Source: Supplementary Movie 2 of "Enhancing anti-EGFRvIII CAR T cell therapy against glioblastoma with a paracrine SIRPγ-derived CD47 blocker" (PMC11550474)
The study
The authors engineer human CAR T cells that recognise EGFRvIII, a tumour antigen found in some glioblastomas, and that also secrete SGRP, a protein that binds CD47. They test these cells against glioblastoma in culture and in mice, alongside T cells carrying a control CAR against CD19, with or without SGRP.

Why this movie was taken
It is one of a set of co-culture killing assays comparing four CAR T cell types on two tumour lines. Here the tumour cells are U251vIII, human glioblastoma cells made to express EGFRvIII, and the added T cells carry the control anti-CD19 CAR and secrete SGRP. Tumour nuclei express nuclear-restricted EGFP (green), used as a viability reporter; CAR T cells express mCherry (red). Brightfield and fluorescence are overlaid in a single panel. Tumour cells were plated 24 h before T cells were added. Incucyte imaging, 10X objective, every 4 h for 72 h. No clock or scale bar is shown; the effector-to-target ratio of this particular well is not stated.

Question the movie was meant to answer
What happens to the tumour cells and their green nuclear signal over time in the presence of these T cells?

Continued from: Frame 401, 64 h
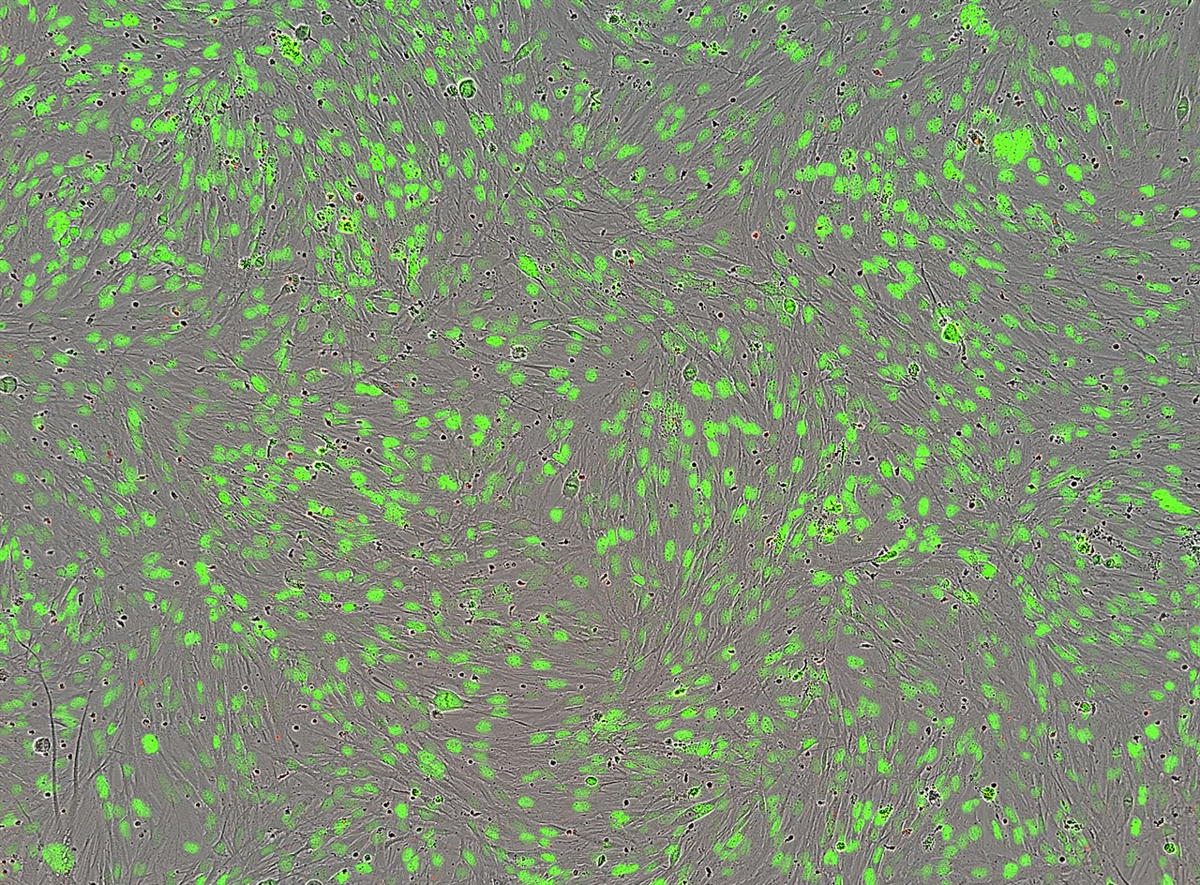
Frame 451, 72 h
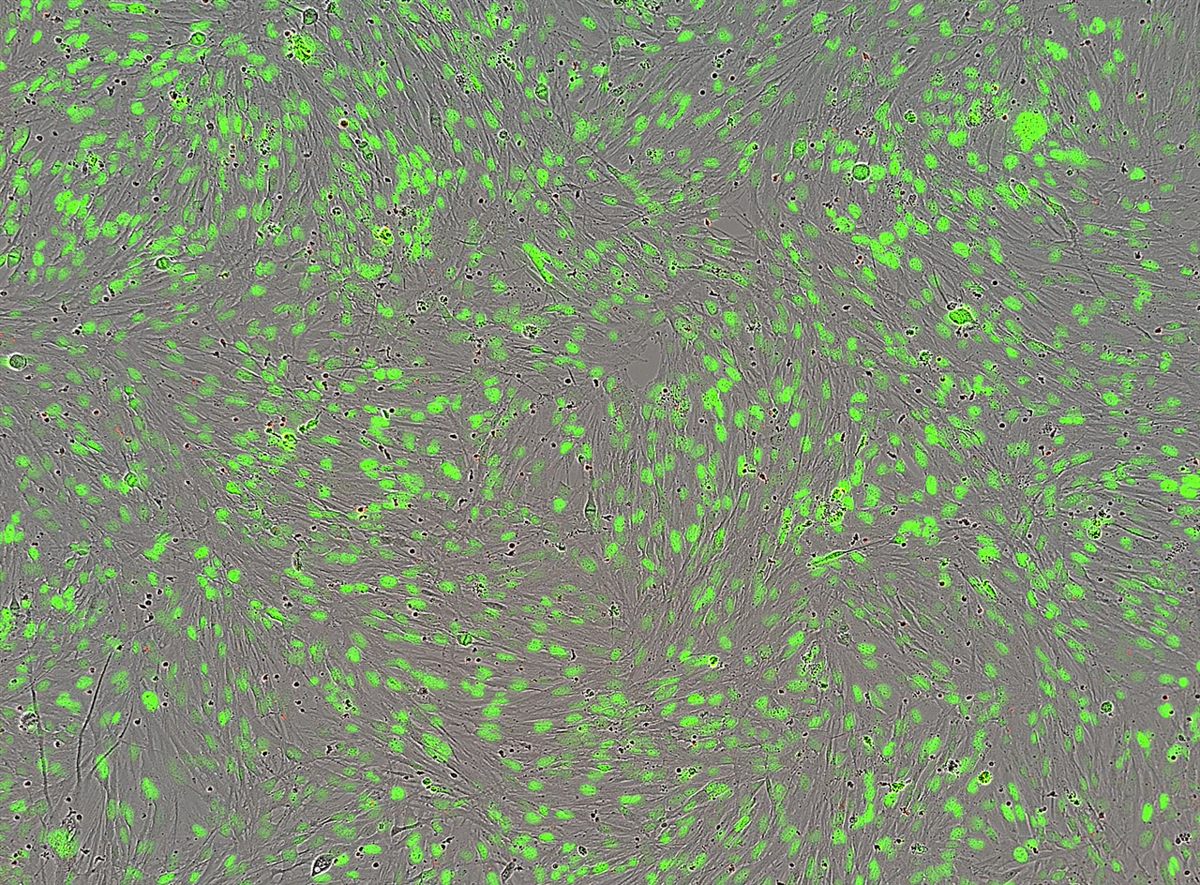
The glioblastoma cells end the assay as a living, largely confluent sheet, with nuclear EGFP still widespread. The sheet is still cycling: earlier rounded cells have flattened back in, while new ones have rounded up, some with metaphase bars, among them a large one near the multinucleated cell. That cell's nuclei remain in one tight rosette, further supporting failed division. The cell that formed the three-armed figure behaves differently: by 68 h one nucleus stands apart from its other lobes, so it may have split unequally or only spread its nuclei. The formerly migrating cell has broadened without clearly dividing; with EGFP and its process retained, it looks stressed or arrested rather than dead.

Some local loss continues. Granular debris persists among intact nuclei, and two small bare patches are present mid-sheet. A rounded cell, in one case with a metaphase bar, lay at the edge of each at 68 h, so retraction for mitosis may have opened them without any killing.

T cells are sparse, well below half their starting number, with no expansion or large clusters. Over 72 h, neither SGRP nor alloreactivity has produced visible broad killing, as expected for a CAR without its target and no macrophages to exploit CD47 blockade. Without a tumour-only well here, a modest effect cannot be excluded.

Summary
An anti-CD19 CAR should find no target on U251vIII glioblastoma cells, and SGRP's block of CD47 mainly helps macrophages, which were not added. Any killing here would therefore need another route, such as alloreactivity. At 0 h the tumour cells were spread with bare patches between them, and most kept nuclear EGFP. They filled most gaps by 12 h and formed a nearly confluent, swirling sheet by 24 h. Countable nuclei rose about 1.6-fold by 24 h but only to about 1.9-fold by 72 h, so net growth slowed after crowding, although overlap makes late counts approximate. Metaphase cells, with EGFP released around dark chromosome bars, still appeared through 72 h. Deaths became slightly more frequent from 32 h but stayed scattered, and neighbours covered most of the lost ground. Faulty mitoses left some large cells alive with multiple nuclear lobes. T cells polarised by 4 h and moved over the tumour cells but never expanded or formed large clusters. From about 20 h a few knots of T cells sat on single tumour cells, some of which broke up. Visible T cells fell by roughly a third by 24 h and well over half by 72 h, probably through death or detachment, although some may be hidden in the dense sheet.

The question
The tumour cells survive, proliferate to confluence and keep widespread nuclear EGFP despite these T cells. The movie answers this clearly for the population: EGFP-positive area rises from about 12% to 23% of the field, with no spreading loss. The study's other movies sharpen this. With anti-CD19 CAR T cells lacking SGRP (Supplementary Movie 1), the same tumour line also grows to confluence, with countable nuclei up about 1.7-fold and similar scattered deaths. With anti-EGFRvIII CAR T cells secreting SGRP (Supplementary Movie 4), T cell clusters form by 24 h, mCherry area rises about eightfold and most spread tumour cells are gone by 48 h. So effective killing looks very different and follows the CAR's target, while SGRP alone adds no obvious killing. The cause of the scattered deaths is answered only partly: T cell contact, crowding and faulty division could all contribute, and 4 h sampling rarely catches the decisive moment. With one well of each kind and no tumour-only well, a small effect cannot be excluded.

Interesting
First, giant cells survive abnormal mitosis. One rounded by 20 h, re-formed lobes by 32 h, held two nuclear clusters at 44 to 56 h and gathered them into a rosette by 64 h. Failed cytokinesis is likely, giving a possible polyploid reservoir. Membrane and centrosome labels with imaging every few minutes, then tracking of progeny, would test it.

Second, dead fragments keep EGFP for many hours, about 20 h at one followed site, so green area probably underestimates recent death. I am confident of the lag but not of its typical length. A caspase-3/7 or membrane-permeability dye in the same wells would time it.

Third, T cells disappear much more here than in the well without SGRP, where visible numbers fall by less than a third. In mice, anti-CD47 antibody led to rapid loss of CAR T cells, but macrophages cleared them (PMC11168929), and none were added here. A direct effect of SGRP on T cells, a weaker T cell batch or well-to-well variation are all possible; this is a guess from one well of each. Viability counts of matched T cells with and without added SGRP, with no tumour present, would test it.

